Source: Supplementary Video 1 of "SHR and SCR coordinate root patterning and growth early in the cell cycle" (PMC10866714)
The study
The authors switch on SHORTROOT (SHR) in living roots of shr2 mutant Arabidopsis, which lack a formative division that makes separate endodermis and cortex layers. They film the roots for many hours and measure protein levels in single nuclei to ask how SHR and its partner SCARECROW relate to the type of cell division.

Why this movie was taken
It is a basic view of the inducible SHR system. The root is SHR:GAL4-GR UAS:SHR-GFP 35S:H2B-RFP in shr2, treated with 10 μM dexamethasone, the full-induction dose. Green is SHR-GFP; magenta is H2B-RFP, a nuclear marker used for normalization. Single panel, confocal maximum intensity projection of the root. Frames are 15 min apart; the printed clock (h:min:s) runs from 00:14:29 to 17:59:29. Whether its zero is dexamethasone addition or the start of imaging is not stated. The length of the scale bar is not given.

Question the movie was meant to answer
Does SHR-GFP signal change after dexamethasone treatment, and if so when and where in the root?

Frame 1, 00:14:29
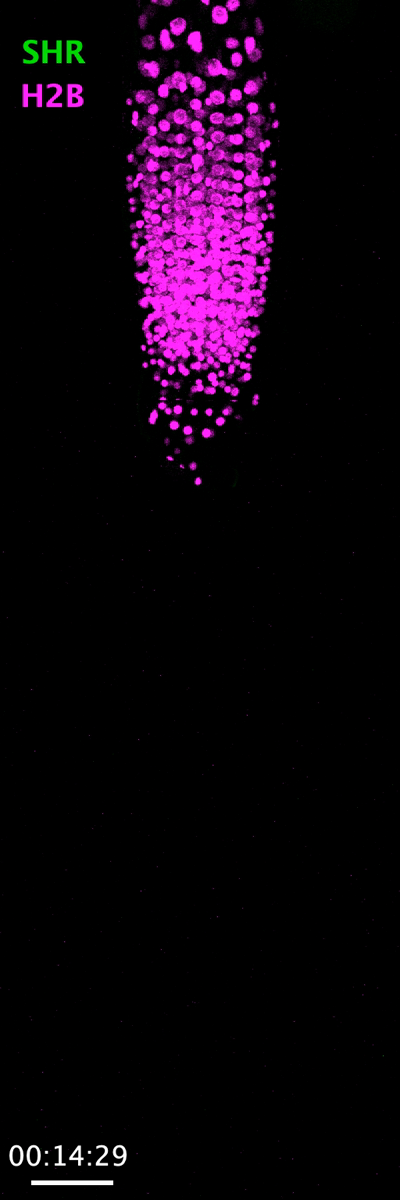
This is a growing Arabidopsis root tip in which the missing regulator SHR can be switched back on. In wild-type roots, stele cells make SHR and the protein moves one layer outward. There SCR holds it in the nucleus, and together they trigger the formative division that splits ground tissue into endodermis and cortex. Roots of shr2 lack that division and keep a single ground tissue layer.

Here the SHR promoter drives GAL4-GR, a fusion expected to stay inactive, largely in the cytoplasm, until dexamethasone binds its receptor domain. It can then enter nuclei and transcribe SHR-GFP from the UAS. The experiment asks when SHR accumulates, and where.

At this point the system looks uninduced: H2B-RFP marks nuclei throughout the tip, but no SHR-GFP is discernible. Either dexamethasone has only just arrived, or transcription, translation and GFP maturation have not yet yielded detectable protein; the clock's unstated zero leaves this open. Very weak SHR-GFP could also be hidden under the intense H2B-RFP. The meristem is intact, with small, crowded nuclei in files, larger and more widely spaced nuclei shootward where cells are probably starting to elongate, and sparse root cap nuclei at the tip. The projection superimposes tissue layers, so the mutant ground tissue cannot be picked out.

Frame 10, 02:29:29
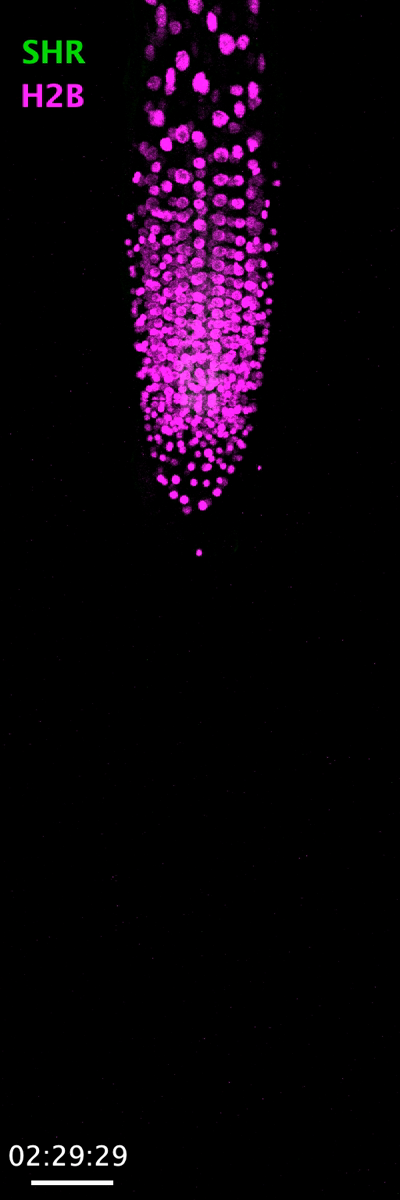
Stele cells have begun to make SHR-GFP. Signal along the midline of the lower meristem first rises above background between about 01:15 and 01:45, shows as a faint pale overlay on the H2B-RFP by about 02:00, and keeps climbing through 02:29, while files to either side stay close to background. That midline position fits the stele, where the SHR promoter should be active, and dimmer H2B-RFP alone would not add the overlay. A lag of an hour and a half or so is reasonable for dexamethasone entry, GAL4-GR activation, UAS transcription, translation and GFP maturation, though the clock's zero is unknown. The projection cannot show whether any SHR has reached the mutant ground tissue, and no formative division is discernible.

Meanwhile the root keeps growing. Shootward nuclei spread apart along their files as their cells lengthen, and this elongation pushes the meristem and cap steadily forward. One nucleus ahead of the cap is increasingly isolated, probably in an outer cap cell being shed.

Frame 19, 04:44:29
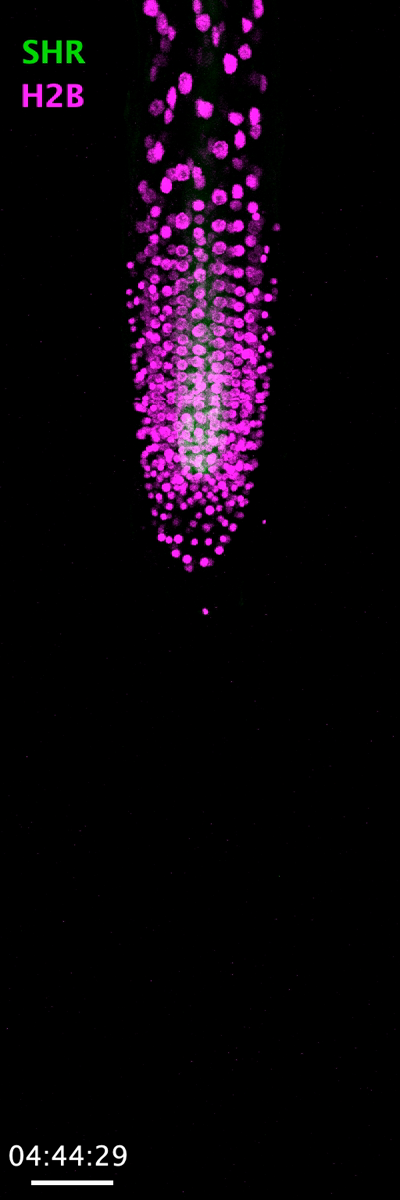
SHR induction is now unmistakable: SHR-GFP builds up steadily through the stele, brightest among the small, crowded cells of the lower meristem. A dimmer stripe becomes visible progressively farther shootward, reaching the start of the elongation zone by 04:44. This need not mean protein is travelling up the root. More likely, stele cells along the axis respond together and weaker ones cross the detection limit later, with less promoter activity or dilution in expanding cells lowering their signal. The rootward boundary is fairly sharp and most of the cap lacks signal, as expected for expression driven by the SHR promoter.

SHR-GFP also fills spaces between the labelled nuclei, consistent with the cytoplasmic plus nuclear pool known in wild-type stele. Overlapping tissue hides any flanking files of SHR-positive nuclei in this projection. A median optical section of this same root (Supplementary Video 2) does show them: from about 04:00, nuclei in the layer next to the stele carry weak SHR-GFP with dark cytoplasm around them, so SHR is already moving outward. No formative division can be identified.

Growth continues steadily. The isolated cap nucleus advances with the tip at a nearly constant gap, so its cell is probably still attached or carried along.

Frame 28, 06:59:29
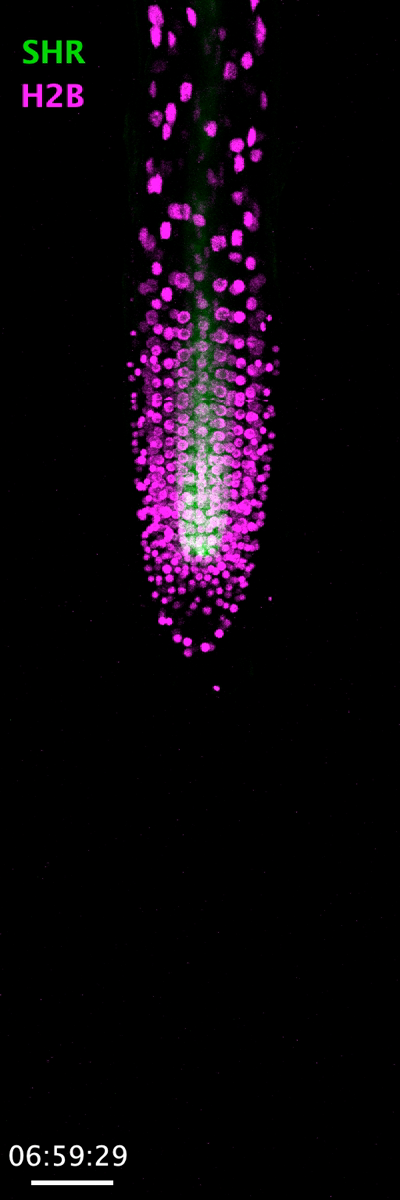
Stele cells keep accumulating SHR-GFP, so synthesis still outpaces loss by degradation and dilution. The response is steepest in the youngest stele, just shootward of the sharp boundary near the stem-cell niche, where nuclei have turned from pink-tinged to nearly white. That pallor suggests SHR is entering nuclei, although projection overlap contributes; signal also persists between nuclei, consistent with a continuing cytoplasmic pool.

The weaker shootward stripe now continues through the visible elongation zone, where it looks diffuse and nuclei are only slightly tinted. Lower promoter activity and dilution during expansion probably both contribute. Files bordering the brightest column carry some pale signal, but in projection they could be outer stele or ground tissue. No formative division can be identified.

Growth accelerates while SHR rises: over this interval the meristem advances about 40% faster than in the previous one, while nuclei far up the elongation zone barely move, so the gain is real elongation and not drift of the root. Nuclei in early elongation advance only about half as far as the tip, so cells between them and the tip supply much of this growth. Whether SHR causes the speed-up cannot be told from one root. The isolated cap nucleus now lags slightly, suggesting its cell is loosening.

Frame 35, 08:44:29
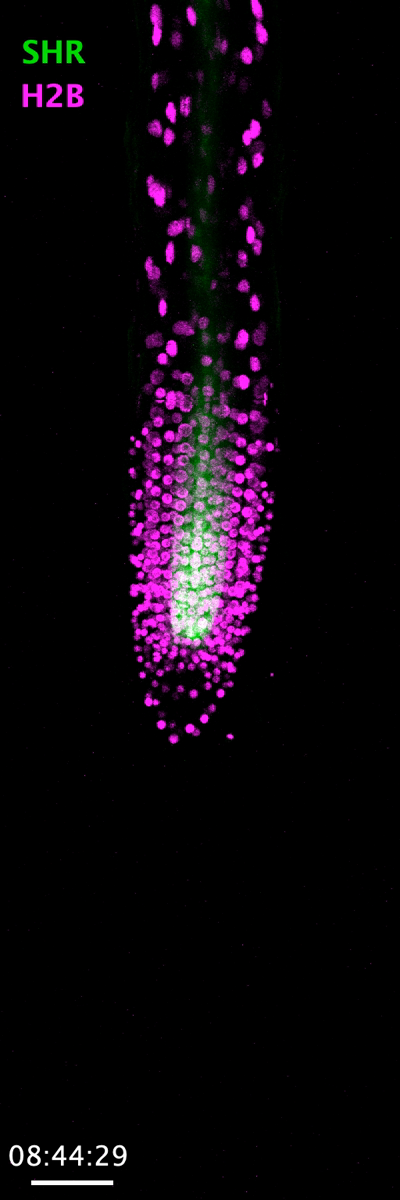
The stele is still accumulating SHR-GFP, and the strongly expressing domain is lengthening shootward: pale, SHR-rich nuclei now occupy a longer stretch of the meristem. Sustained synthesis probably combines with SHR retained in cells and daughters as they are displaced from the niche. The sharp rootward boundary keeps an almost constant distance from the cap tip as the root grows, so expression starts at a fixed position in the meristem.

The bright column lengthens without clearly widening, arguing against broad spread into outer layers. Along its lower flanks, pale border nuclei have little signal between them, whereas inner cells also carry strong internuclear SHR-GFP. Outer stele seen in projection could look similar, but in a median section of this same root (Supplementary Video 2) ground tissue nuclei beside the lower stele carry SHR-GFP while their cytoplasm stays dark. SHR has therefore moved one layer outward and is held in nuclei there, as known in wild type (PMC4946880). No formative division can be identified.

The root tip is still accelerating and has drawn level with the isolated cap nucleus, which moves forward more slowly. This supports a loosening cap cell, partly dragged along.

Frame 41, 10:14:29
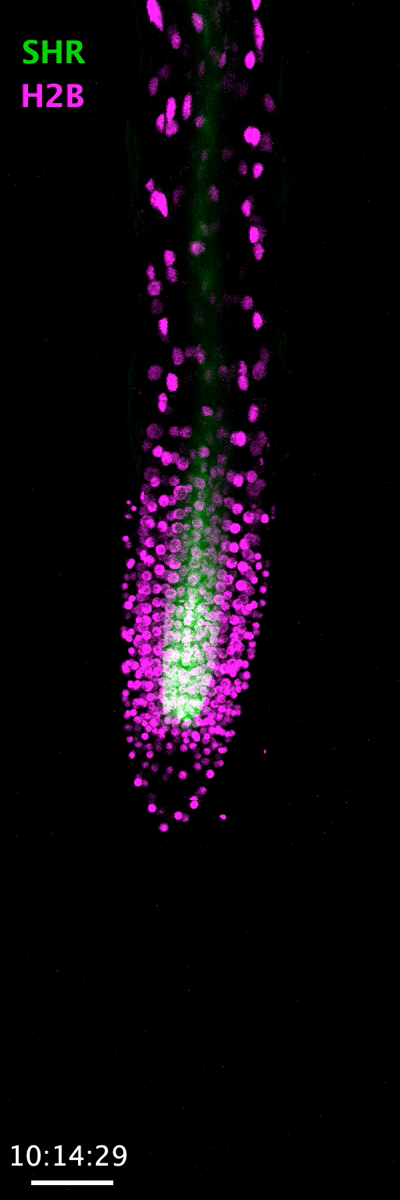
SHR accumulation next to the stem-cell niche now appears to be approaching a steady state. The youngest stele cells brighten only slowly, so they are probably making SHR-GFP about as fast as degradation and growth dilution remove it. The strongly expressing domain gains a little more length: as growth carries its rootward boundary forward, its shootward edge advances almost as far. Cells displaced through the meristem largely keep the SHR level they had, while those entering elongation dim. Near-saturated signal could still hide some continuing rise. The gradient into the faint elongation-zone stripe persists.

Both nuclear and internuclear pools remain in the inner stele, including internuclear signal at the rootward end beside the stem-cell niche. The pale flanking strips, with little SHR between nuclei, persist on both sides without spreading outward, as expected for SHR held in the adjacent ground tissue. No formative division can be identified.

The tip now advances at about twice its early rate while older elongation-zone nuclei barely move, so growth comes from cells nearer the tip. The loose cap nucleus lags only slightly, so its cell is still largely carried along.

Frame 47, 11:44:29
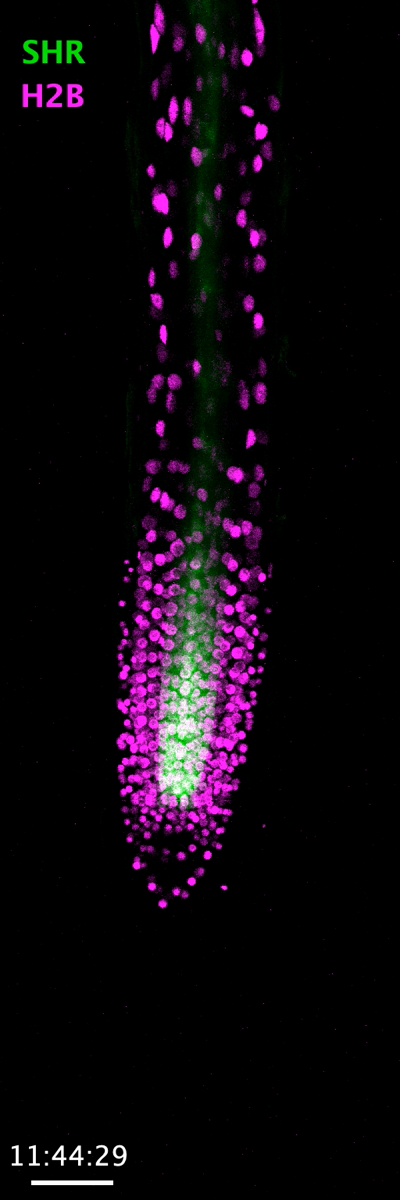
SHR-GFP in the youngest stele stays near a plateau, and the bright domain moves forward with the root while still lengthening slightly, its rootward boundary at a fixed distance from the cap tip. Stele cells carried shootward through the meristem lose only about a tenth of their signal over this interval, so most of their SHR is kept or replaced as they are displaced. Cells that begin to elongate lose more. Falling promoter activity, degradation and growth dilution could each contribute, and near-saturated signal may hide changes in the very brightest cells.

Inner stele cells retain nuclear and internuclear SHR. Pale flanking strips persist beside them without widening, so outward movement remains confined. Neither strip visibly resolves into two parallel files, so no formative division can be identified, although the projection could conceal one.

Nuclei at the meristem's shootward edge spread apart and advance only about half as far as the tip, while older nuclei barely move. Thus cells keep leaving the meristem and elongating, with SHR induced and growth sustained. The loose cap nucleus lags slightly farther behind.

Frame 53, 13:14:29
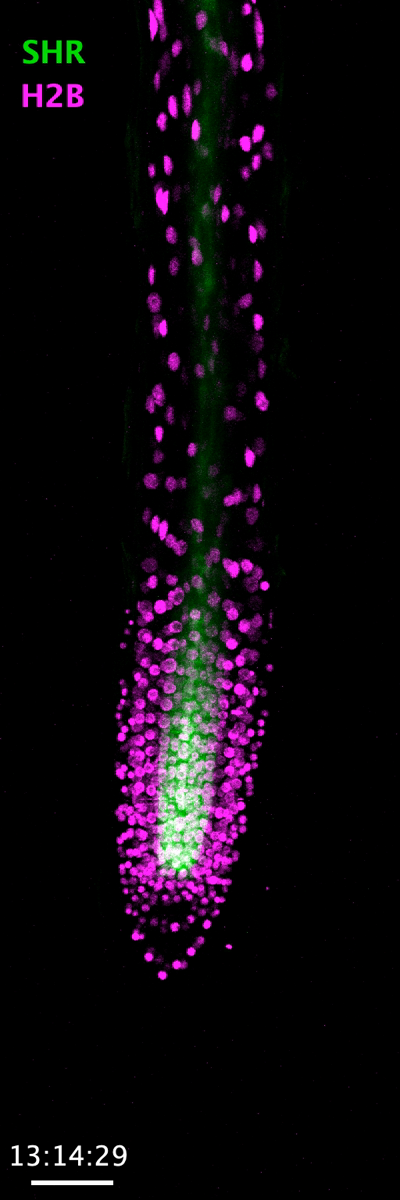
Ground tissue cells beside the SHR-rich stele are now probably undergoing formative divisions. At about 12:44, in the file flanking the column near its shootward end, condensed chromatin appears as two small masses lying side by side across the root, with another tilted figure just rootward. Daughters separating across a file, and not along it, would split one layer into two. The projection leaves the layer uncertain, but a median section of this same root (Supplementary Video 2) places these figures in the ground tissue and shows side-by-side pairs replacing single nuclei there from about 12:30. By contrast, an outer cell at about 13:00 starts an ordinary proliferative division, its chromatin plate lying crosswise to the root axis.

The stele's SHR stays high. The strongly expressing domain lengthens slightly as its shootward edge recedes from the niche at about the pace of the cells themselves, so stele cells carry much of their SHR with them. A short row of pale nuclei persists just beyond the last strong internuclear SHR. SHR is known to be retained in quiescent-centre nuclei in wild type (PMC4946880), and the median section supports niche cells holding SHR here.

Growth continues, with cells at the meristem's shootward edge again moving about half as far as the tip. Both outer cap nuclei lag progressively, suggesting loosening cap cells.

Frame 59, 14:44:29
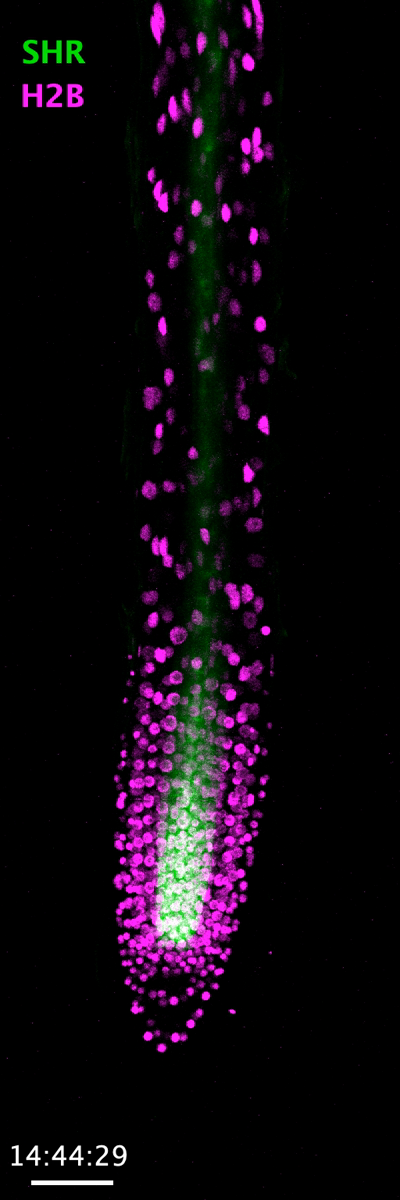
The stele holds its SHR-GFP pattern while the root keeps growing. The strongly expressing domain advances almost as far as the cap tip, at nearly unchanged length over this interval. Stele cells displaced through the shootward meristem dim by only a tenth or two, and their H2B-RFP declines alongside, so dilution could explain much of this loss. SHR falls clearly relative to H2B-RFP only farther up, where cells begin to elongate and nuclei turn pink-tinged. Weaker SHR synthesis there, now or when the cells were first induced, could explain that, although overlapping outer nuclei blur the ratio.

The larger, more widely spaced stele cells at the shootward end show SHR between their nuclei, so the cytoplasmic pool persists as they dim. The pale flanking strips and the short row of pale nuclei at the rootward end also persist without spreading outward. This projection does not resolve the strips into paired files, but the median section of the same root (Supplementary Video 2) shows a run of side-by-side nuclear pairs in one ground tissue file by about 14:30, so formative divisions are spreading among neighbouring cells.

Early elongation-zone nuclei move only about a third as far as the tip, and older ones barely move, so growth still comes mainly from cells nearer the tip. Both loosening cap nuclei lag slightly.

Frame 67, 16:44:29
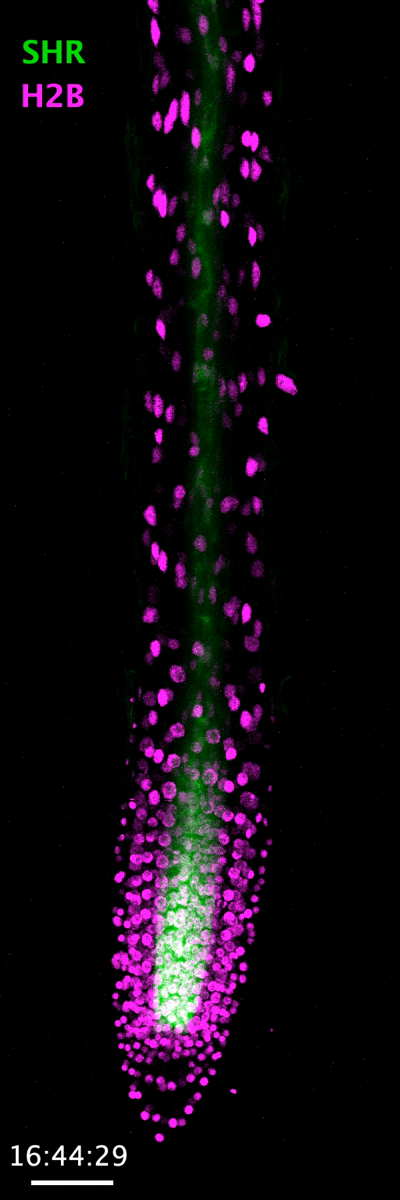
Higher up the root, where cells have almost stopped elongating, epidermal cells are growing root hairs, and one nucleus is moving into its hair. Faint outlines bulge from the epidermis: one low bulge is already present before 15:00, and from about 15:15 a longer protrusion slants rootward just above it. At 16:14 a nucleus lies in the epidermis at the base of that protrusion; by 16:29 it has crossed the epidermal outline, and it then brightens and shifts farther outward. In Arabidopsis the nucleus is known to enter and follow the growing hair (PMC13596882), so this fits better than a drifting cap cell. It carries no obvious SHR-GFP, as expected outside the stele.

The stele keeps its strong SHR-GFP domain, which lengthens slightly as the sharp rootward boundary advances with the cap tip and displaced stele cells keep much of their signal. Inner stele still carries nuclear and internuclear pools. The pale flanking strips stay confined and do not resolve into paired files here. In the median section of the same root (Supplementary Video 2), the best-resolved ground tissue pair has an SHR-bright inner nucleus beside an SHR-poor outer one, as expected if the inner daughter holds the incoming SHR.

Growth continues a little more slowly, and both loosening cap nuclei lag slightly farther.

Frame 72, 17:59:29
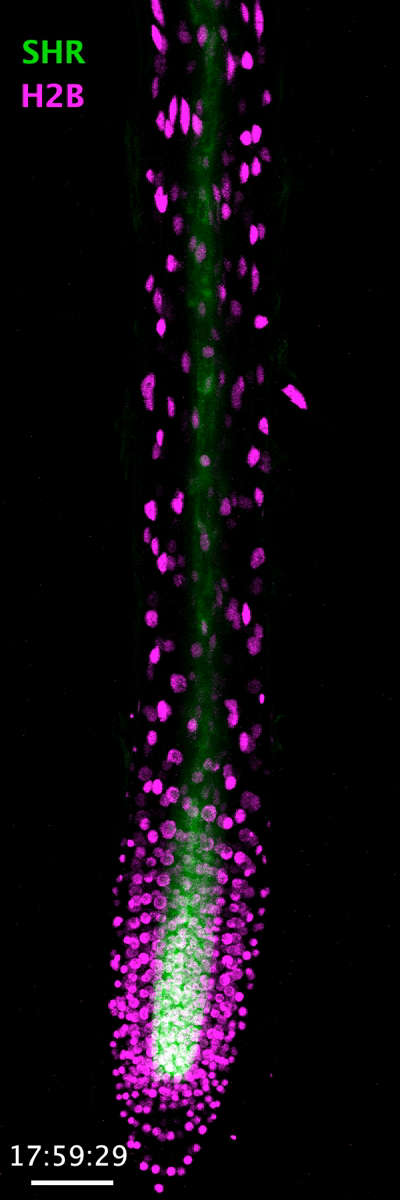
Stele cells end the movie still holding SHR-GFP. The youngest cells stay near their plateau, while the strongly expressing stretch is still lengthening as displaced meristem cells carry SHR shootward; signal fades only as they enter elongation. Inner stele keeps nuclear and internuclear pools, and the pale flanking strips remain confined.

Higher up, the nucleus in the root hair moves farther outward and slightly rootward and becomes narrower and more elongated, as if shaped by the narrow hair, whose faint outline extends beyond it. Nearby epidermal nuclei hardly move.

Overall, dexamethasone-treated stele goes from no detectable SHR-GFP to signal between about 01:15 and 01:45 on the clock and rises steeply near the niche until roughly ten hours. That youngest stele then nearly levels off, but the strongly expressing stretch grows by about a third between 10:14 and the end. Growth continues throughout, reaching twice its early rate around 10 h and then easing. The projection alone gives only hints of outward movement and of formative division, at about 12:44; the median section of the same root (Supplementary Video 2) supports both. Proof of new walls would still need cell outlines.

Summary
Dexamethasone should release GAL4-GR into nuclei, where it drives SHR-GFP from the UAS wherever the SHR promoter is active. That restores the regulator that shr2 roots lack. At 00:14 no SHR-GFP is discernible among H2B-RFP nuclei. Midline signal rises above background between about 01:15 and 01:45, is visible by about 02:00 and unmistakable by 04:44. By 06:59 the young stele is brightest, beginning at a sharp boundary near the stem-cell niche, with a dim stripe running through the elongation zone. SHR lies both in and between the inner stele nuclei.

Near the niche, SHR almost levels off after roughly 10 h. The strongly expressing stretch nevertheless keeps lengthening, by about a third between 10:14 and 17:59, because stele cells displaced through the meristem keep most of their SHR and dim mainly as they elongate. Clipping of the brightest pixels may hide a small further rise. At about 12:44, paired chromatin masses lying across a file beside the stele probably mark formative divisions. The root grows throughout, and late in the movie epidermal cells form root hairs.

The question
Yes: SHR-GFP rises during dexamethasone treatment. The movie answers this clearly for visible onset and for the main location. Signal is absent at 00:14, detectable by about 01:45, strong and axial at 06:59, and near plateau beside the niche from 10:14, while the domain still extends shootward to 17:59. It is strongest in the meristematic stele, weaker shootward, and absent from most of the cap and outer layers.

The answer is partial for the true lag, because the clock's zero is unstated, and for causation, because no untreated root is shown. A companion root given low dexamethasone (Supplementary Video 5) shows only weak SHR-GFP that peaks and falls, so the high, lasting signal here fits full induction. Pale nuclei flanking the stele cannot be assigned from this projection alone. A median section of the same root (Supplementary Video 2) shows SHR in ground tissue nuclei from about 04:00, in a niche nucleus later, and side-by-side ground tissue pairs from about 12:30. Outward movement is therefore supported, and formative division is likely, though no walls are labelled.

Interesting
1. The root's elongation rate doubles between about 05:00 and 10:00, then eases by roughly a quarter by the end. Nuclei in the mature zone hardly move, so stage drift does not explain it. The change is clear; its cause is a guess. Cells could be recovering from mounting, or restored SHR could be promoting growth. Compare mock-treated shr2 and dexamethasone-treated roots lacking UAS:SHR.

2. The shootward edge of strong SHR recedes from the niche at about the pace of the stele cells (10:14 to 17:59). This suggests that the meristem cells best induced early keep their SHR, and that the gradient partly records where cells were when induction began. The edge's movement is measured, but whether cells retain old protein or keep making new is unknown. Track single nuclei in optical sections and measure SHR decay after dexamethasone washout.

3. Formative divisions seem to come about eight hours after SHR is first detectable in ground tissue, and in the best-resolved pair the inner nucleus keeps more SHR than the outer (Supplementary Video 2, about 15:15 to 16:30). This is moderately secure, because the optical section shifts between frames. A membrane marker with tracked ground tissue nuclei would show which divisions are formative and how each daughter's SHR changes.

